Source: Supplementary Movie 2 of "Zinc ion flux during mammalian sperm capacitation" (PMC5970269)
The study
The authors label living boar, bull and human spermatozoa with a fluorescent zinc probe, sort them into classes ("signatures") by where the zinc signal lies, and compare these before and after in vitro capacitation, the maturation that prepares sperm for fertilization.

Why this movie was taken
To relate zinc labelling to behaviour in sperm at the zona pellucida, the coat around the oocyte. Spermatozoa are filmed with a mature (MII) oocyte; the paper points to pig gametes but does not state the species for this movie. Left: a still fluorescence image taken at the start of recording (2.0 s exposure), not a time lapse, because the probe bleaches quickly. Green is the zinc probe FluoZin-3; blue is sperm-head DNA (labelled DAPI; the methods name Hoechst 33342). The first frame shows both colours, the last only green. Right: differential interference contrast (DIC) video, output at 30 frames per second. An arrow labelled "Signature 2", the authors' class name, marks one spermatozoon in both panels. Scale bar 10 µm; no clock.

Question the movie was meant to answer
What zinc labelling does a spermatozoon at the zona pellucida have, and how does that spermatozoon move?

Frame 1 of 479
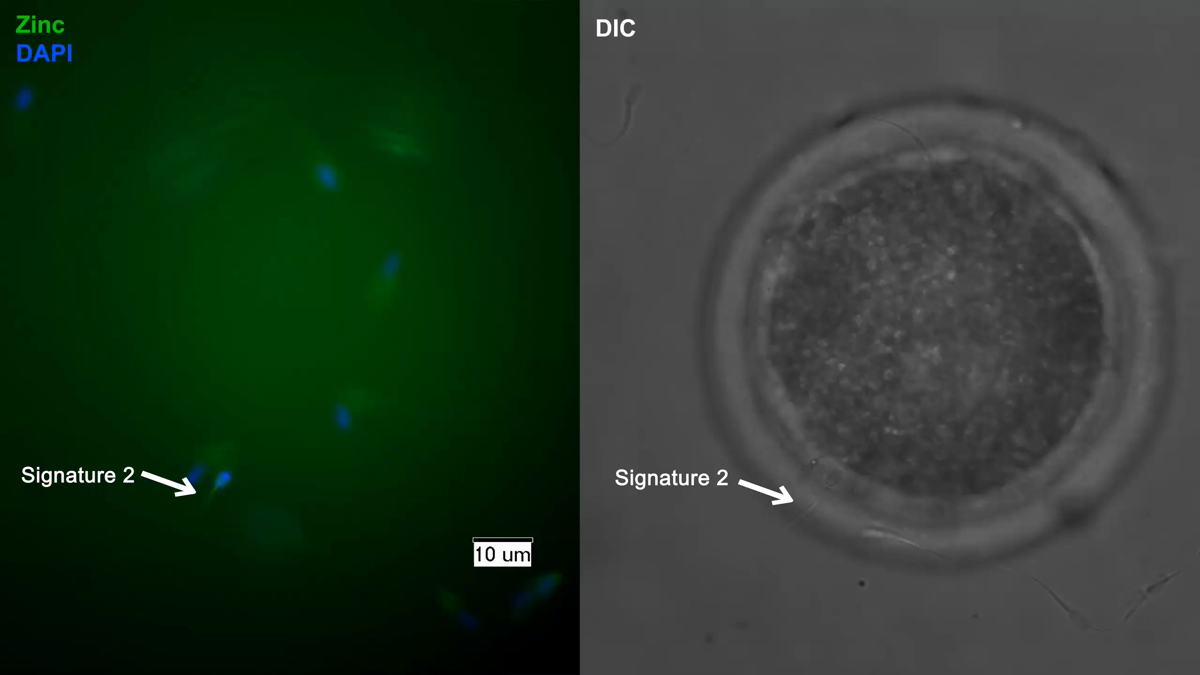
A mature oocyte, arrested at metaphase II, is surrounded by its zona pellucida, the glycoprotein coat that a spermatozoon must bind and penetrate. The oocyte has dense granular cytoplasm, probably rich in lipid droplets if it is a pig egg, and a clear zona ring with no cumulus cells around it. Several spermatozoa lie over or near the zona, and others are free in the medium.

Before a sperm can fertilize, it must capacitate: its membrane and ion balance change, and its flagellum can hyperactivate, beating with large, asymmetric bends. Seminal zinc is thought to restrain this, partly by blocking the proton channel Hv1, so zinc loss would lift a brake. In the authors' scheme, Signature 2 is an early step of that loss, with zinc still in head and midpiece.

The marked sperm fits this loosely: FluoZin-3 overlaps its head DNA and continues in a thin streak, probably the midpiece, directed away from the oocyte, so its head points inward at the zona. Neighbouring heads show weaker or blurred zinc, partly because of focus and motion during the exposure. The haze over the oocyte could be zinc, loose probe or autofluorescence. Binding and beating cannot yet be judged.

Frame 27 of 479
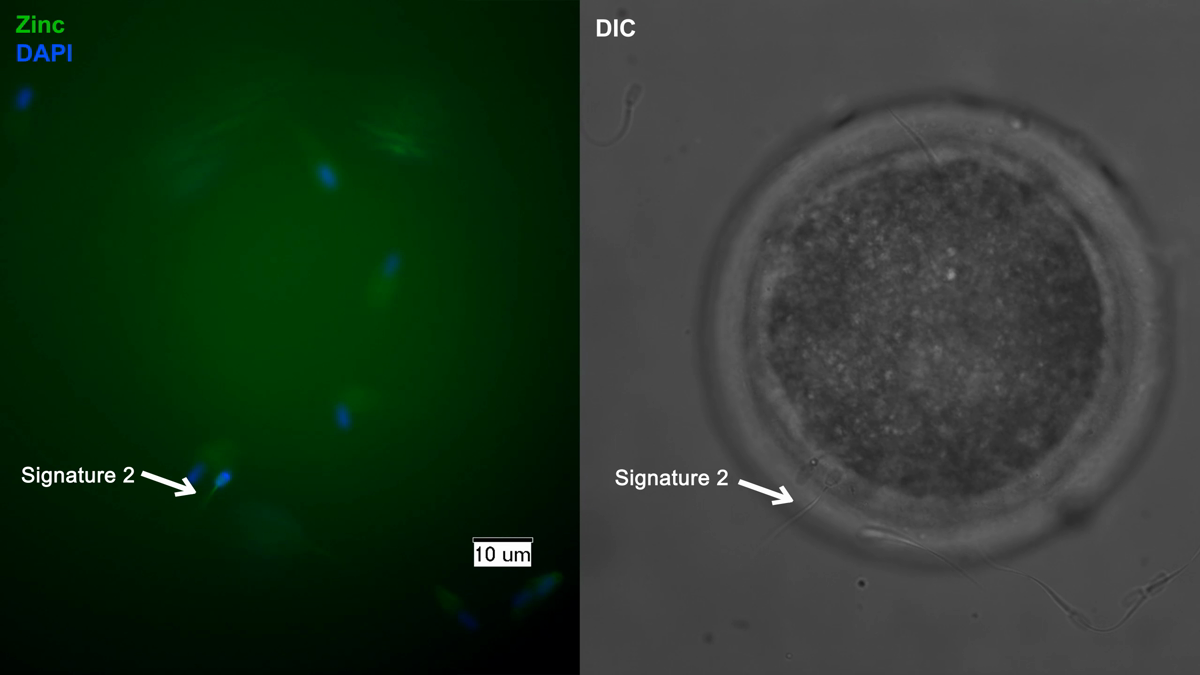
The marked spermatozoon is beating its tail against a head that is held at the zona. Over just under a second of playback its head stays at the inner part of the clear coat as seen in projection, while the outer flagellum flips repeatedly between nearly straight and bowed, reversing about a dozen times and swinging by roughly a head length. So quick a back-and-forth needs dynein sliding the axoneme's microtubules. The head is probably tethered by zona glycoproteins, though its depth is unclear and it could lie on the coat rather than in it.

The sperm over the opposite side of the zona also beats: its outer tail goes from curved to straight and back several times before settling mostly straight, with its inner end fixed. The sperm in the medium keep still tails, so flow cannot explain the movement, and they are probably stuck to the dish or immotile.

In reviewed work by the same group, Signature 2 sperm show hyperactivated motility (PMC6321397), so an active tail fits the label. Whether these bends are large enough to be called hyperactivated is not yet clear.

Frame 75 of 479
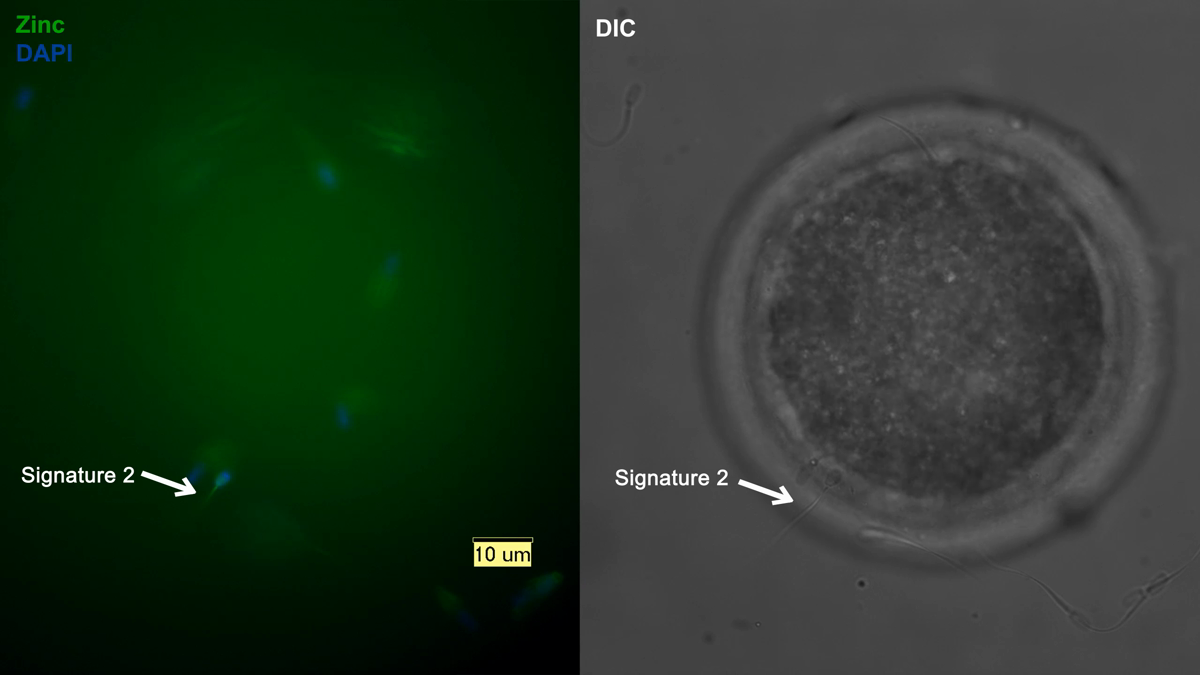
The marked spermatozoon keeps beating on its anchored head through another 1.6 s of playback, with no advance into the zona. Its flagellum reverses about 20 times, and the outer part swings between a nearly straight line and a bow that opens mostly to one side. That one-sidedness is a feature of hyperactivated beats in boar sperm (PMC9019019), although these bends look shallow. The apparent rate is a lower limit, because the tail often changes side within a frame or two and faster strokes would be missed.

The sperm across the oocyte also continues to beat at its outer tail, while its average posture drifts from straight towards curved around a held inner end. Neighbours in the medium keep their postures, so both movements are active.

The dimming DNA label is the still image fading between versions. It leaves FluoZin-3 clearer over the marked head and adjoining streak, strengthening the Signature 2 reading: at the start of recording, this sperm held zinc-probe signal in both head and probable midpiece.

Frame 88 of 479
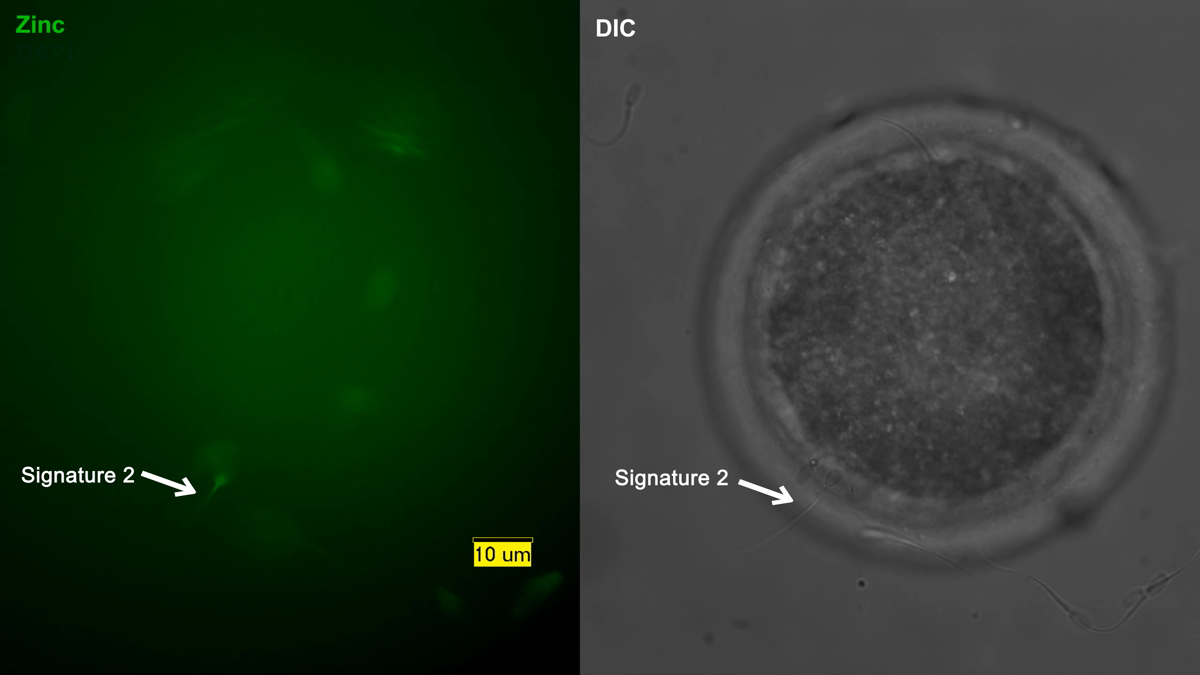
The marked spermatozoon stays anchored and briefly slows within its beat over this roughly 0.4 s of playback. Its flagellum goes from nearly straight to bowed, holds nearly the same posture for several frames, then flicks straight and bowed again, with the head neither advancing nor detaching. The sperm across the oocyte stays in its curved posture.

With the DNA label gone from the still image, FluoZin-3 alone marks a compact spot where the marked head's DNA lay and a streak running outward, consistent with Signature 2. The sperm across the oocyte looks similar but blurrier: zinc signal covers its former head DNA and a fainter streak follows its tail outward, so it too may be Signature 2. In other sperm over the oocyte, the zinc haze lies beside rather than over the former DNA position. That could mean zinc mainly in the midpiece, a later state in the authors' scheme, but movement between the two exposures could produce the same offset. A DNA-labelled sperm far from the oocyte shows almost no probe signal, perhaps because of low zinc or weaker illumination there.

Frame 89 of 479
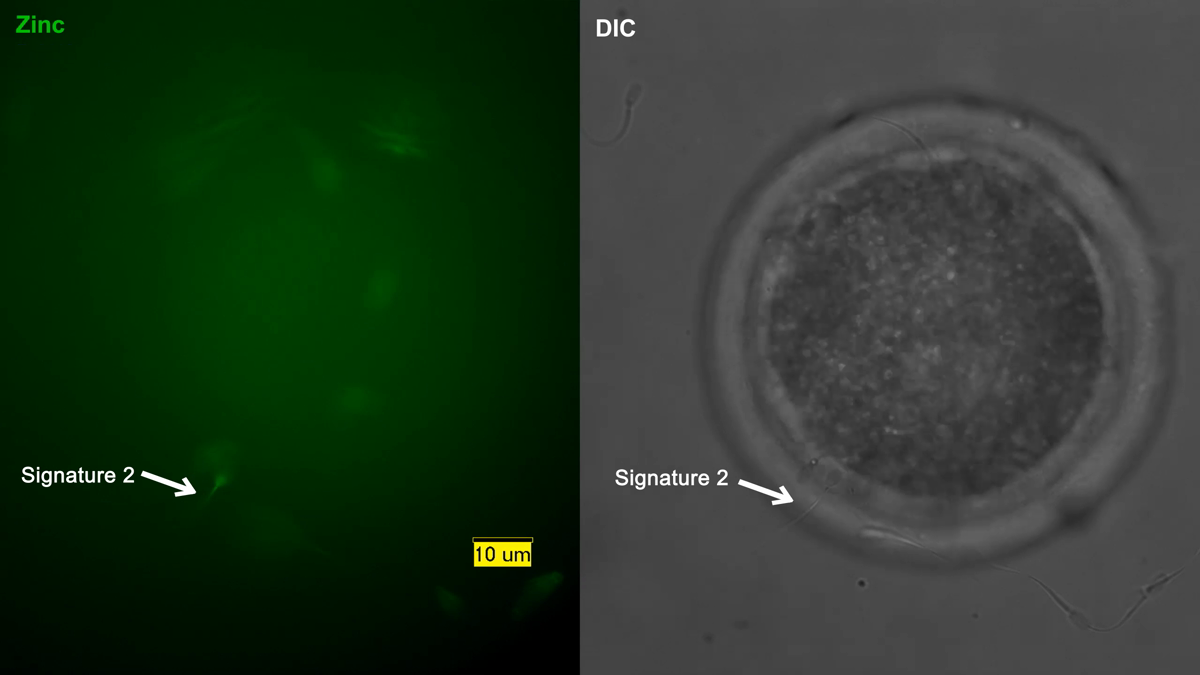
The spermatozoa have not made a stroke here, because the DIC clip returns to its beginning in this single step of about 0.03 s at playback speed. The pattern of granules throughout the oocyte changes at once and now matches the very first frame almost exactly, along with the tail postures. Ooplasm could not rearrange its organelles that fast, so this is neither cytoplasmic streaming nor a response to the sperm.

The match also shows that the ooplasm's pattern had changed gradually during the preceding 2.9 s of playback, through organelle movement or slight focus drift. The marked head is softer and less of its tail is visible, as at the opening, so the shorter tail is lost image detail and not a shape change.

The marked head and the curved sperm across the oocyte hold their places. The zinc still is unchanged and adds nothing new about Signature 2.

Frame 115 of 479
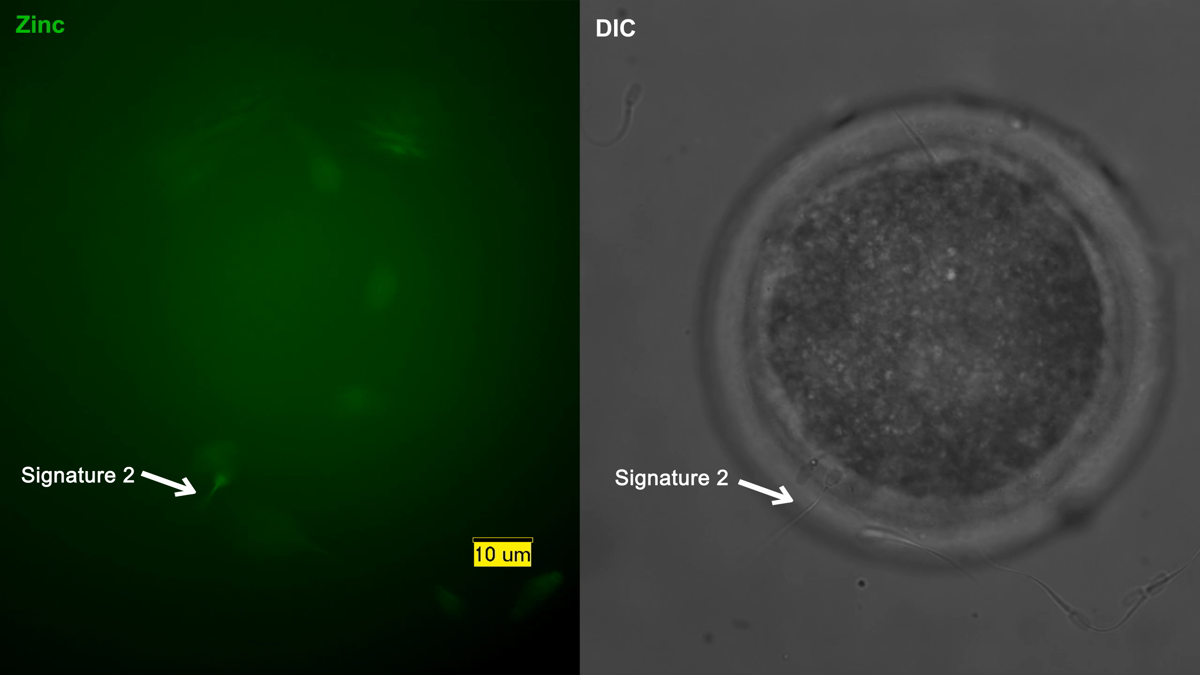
The marked spermatozoon is shown beating again while its head stays tethered at the zona through about 0.9 s of playback. Its outer flagellum flips between straight and bowed about nine times, and the visible tail lengthens outward as image detail returns. These are the same strokes as at the start of the movie, replayed, so they confirm the beat but do not extend the time sampled. Penetration and release are not seen.

The sperm across the oocyte likewise goes from curved to straight and back several times around a fixed inner end, finishing nearly straight, while the free sperm keep still tails. Attachment therefore does not stop either flagellum from working. Because this second sperm also appears to have zinc signal over its head and along the start of its tail, it may be another beating Signature 2 sperm, with less certainty than the marked one.

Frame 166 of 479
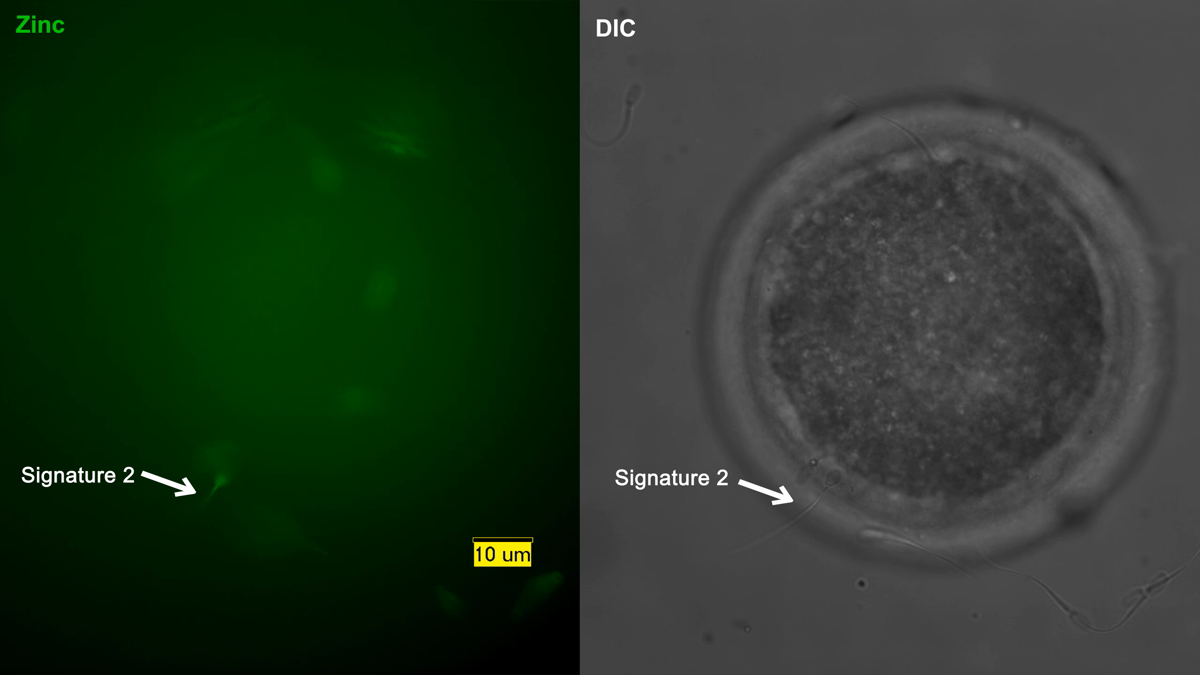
The marked spermatozoon beats throughout this 1.7 s of playback with its head held still at the zona. Its outer tail flips between nearly straight and bowed about two dozen times, often on successive frames, and some frames show two faint tail positions at once. The stroke is therefore close to or faster than the video can resolve, and the beat rate cannot be read. In free boar sperm, beat-cross frequencies near 38–49 Hz have been reported (PMC9019019), beyond the reach of 30 frames per second.

The bends are driven by dynein in the axoneme, since the free sperm beside the oocyte do not move. They are mostly one-sided, as expected of a hyperactivating tail, but shallower than a full whip-like stroke, and the head does not advance. The sperm across the oocyte also beats at its outer tail while its average posture shifts from straight to curved.

The oocyte's outline and zona hold steady. Its granule pattern changes gradually, by organelle movement or slight focus drift.

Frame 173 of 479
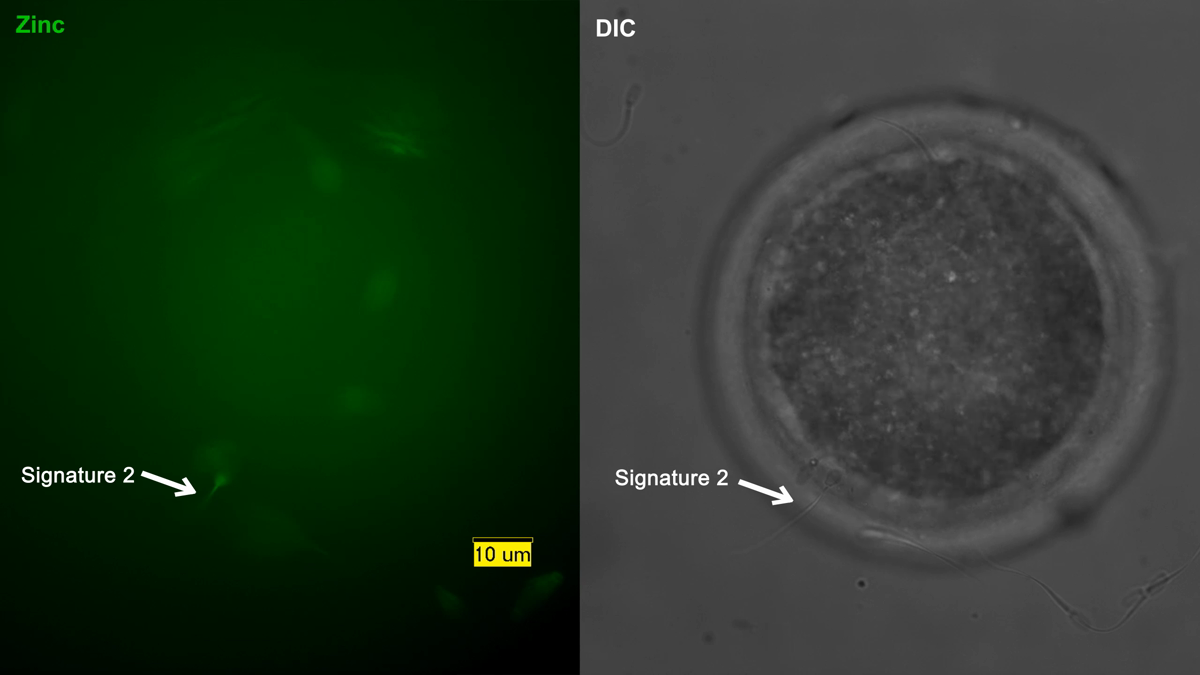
The marked spermatozoon's tail pauses in view for this roughly 0.2 s of playback, holding a shallow outward bow while the head stays tethered at the zona. The beat that filled the preceding interval is not visible here, and the sperm across the oocyte also holds its curve. The same quiet spell came late in the first pass of the clip. It may be a real slackening of the beat, but the outer tail is faint and broken in these frames, so fast small strokes could be lost.

A second, fainter oval outline lies beside the marked head. It is probably another sperm head, and could account for the blurred zinc signal next to the marked one.

The oocyte's granule texture changes a little, but its brightest granule and outline stay put, so there is no clear sign of cytoplasmic streaming.

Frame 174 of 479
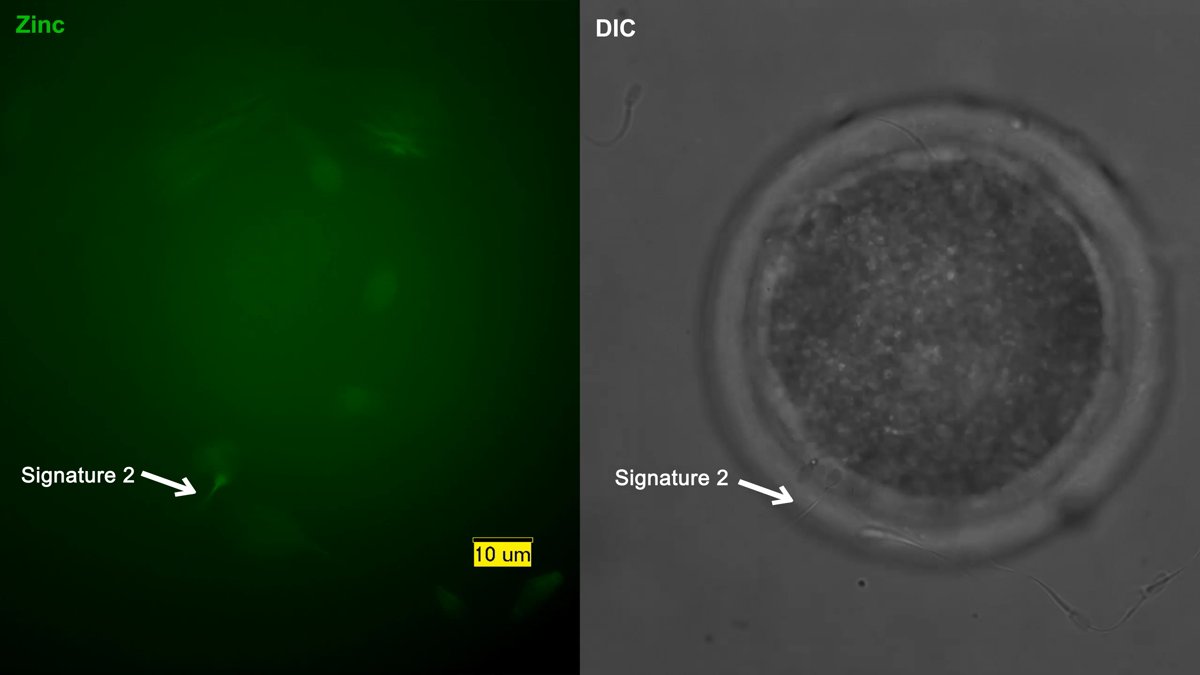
The spermatozoa make no stroke in this single step of about 0.03 s at playback speed, because the clip restarts for a second time, 85 frames after the first. The oocyte's granules jump back to their opening pattern and soften together, while its outline, zona and brightest granule stay in place, so this indicates neither ooplasmic streaming nor egg activation.

The marked head keeps its place and the part of its tail next to the head keeps its direction. The outer tail is barely visible only because image detail is lower at the start of each pass. The beating seen between the two restarts is therefore one recording of about 2.9 s of playback shown twice, and its many strokes are real but not independent repeats.

The sperm across the oocyte keeps its curved tail and the free sperm keep their postures.

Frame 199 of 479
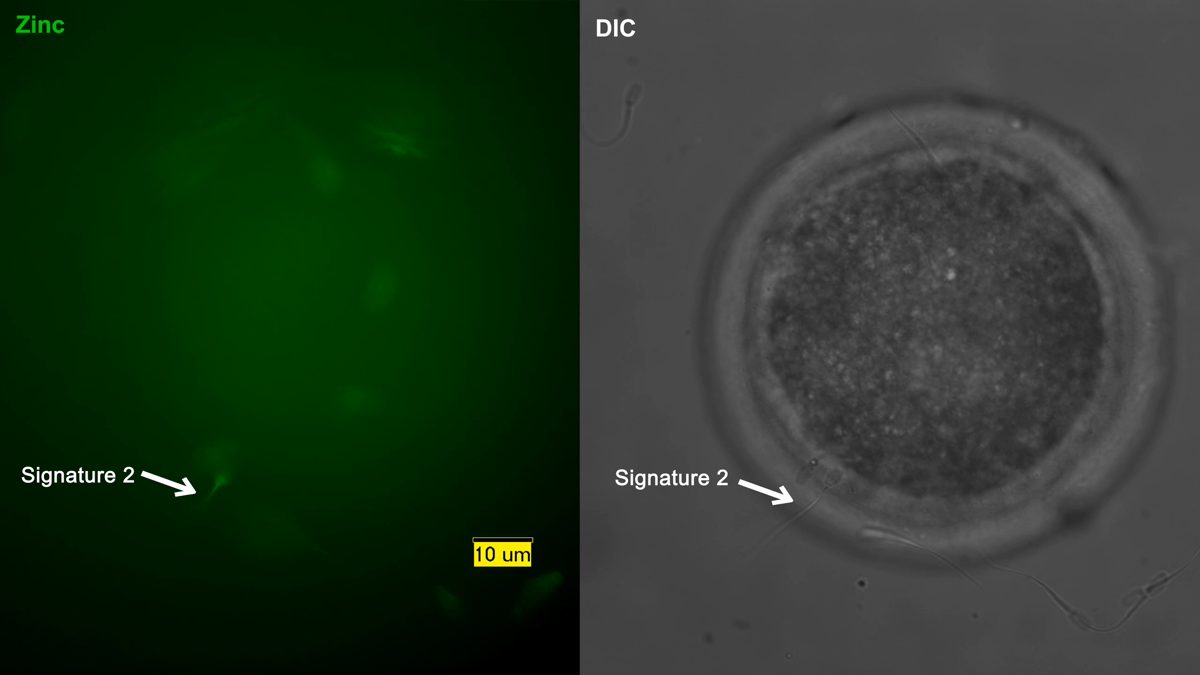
The marked spermatozoon beats again on its tethered head through about 0.8 s of playback, its outer flagellum flipping between straight and bowed about a dozen times without penetration or release. The tail becomes visible farther past the coat as image detail recovers, but the side-to-side flips are genuine movement, because the head beside them stays fixed.

The sperm across the oocyte flips from curved to straight and back several times and ends nearly straight, and the free sperm stay still. Both tails repeat the strokes that followed the earlier start of the clip, about 85 frames before, as expected of a replay. The rhythm within each pass is nevertheless a true beat: it runs over a few frames, far shorter than the replay period. Tethering and beating are therefore shown for about 2.9 s of playback in all, and the oocyte shows no visible response.

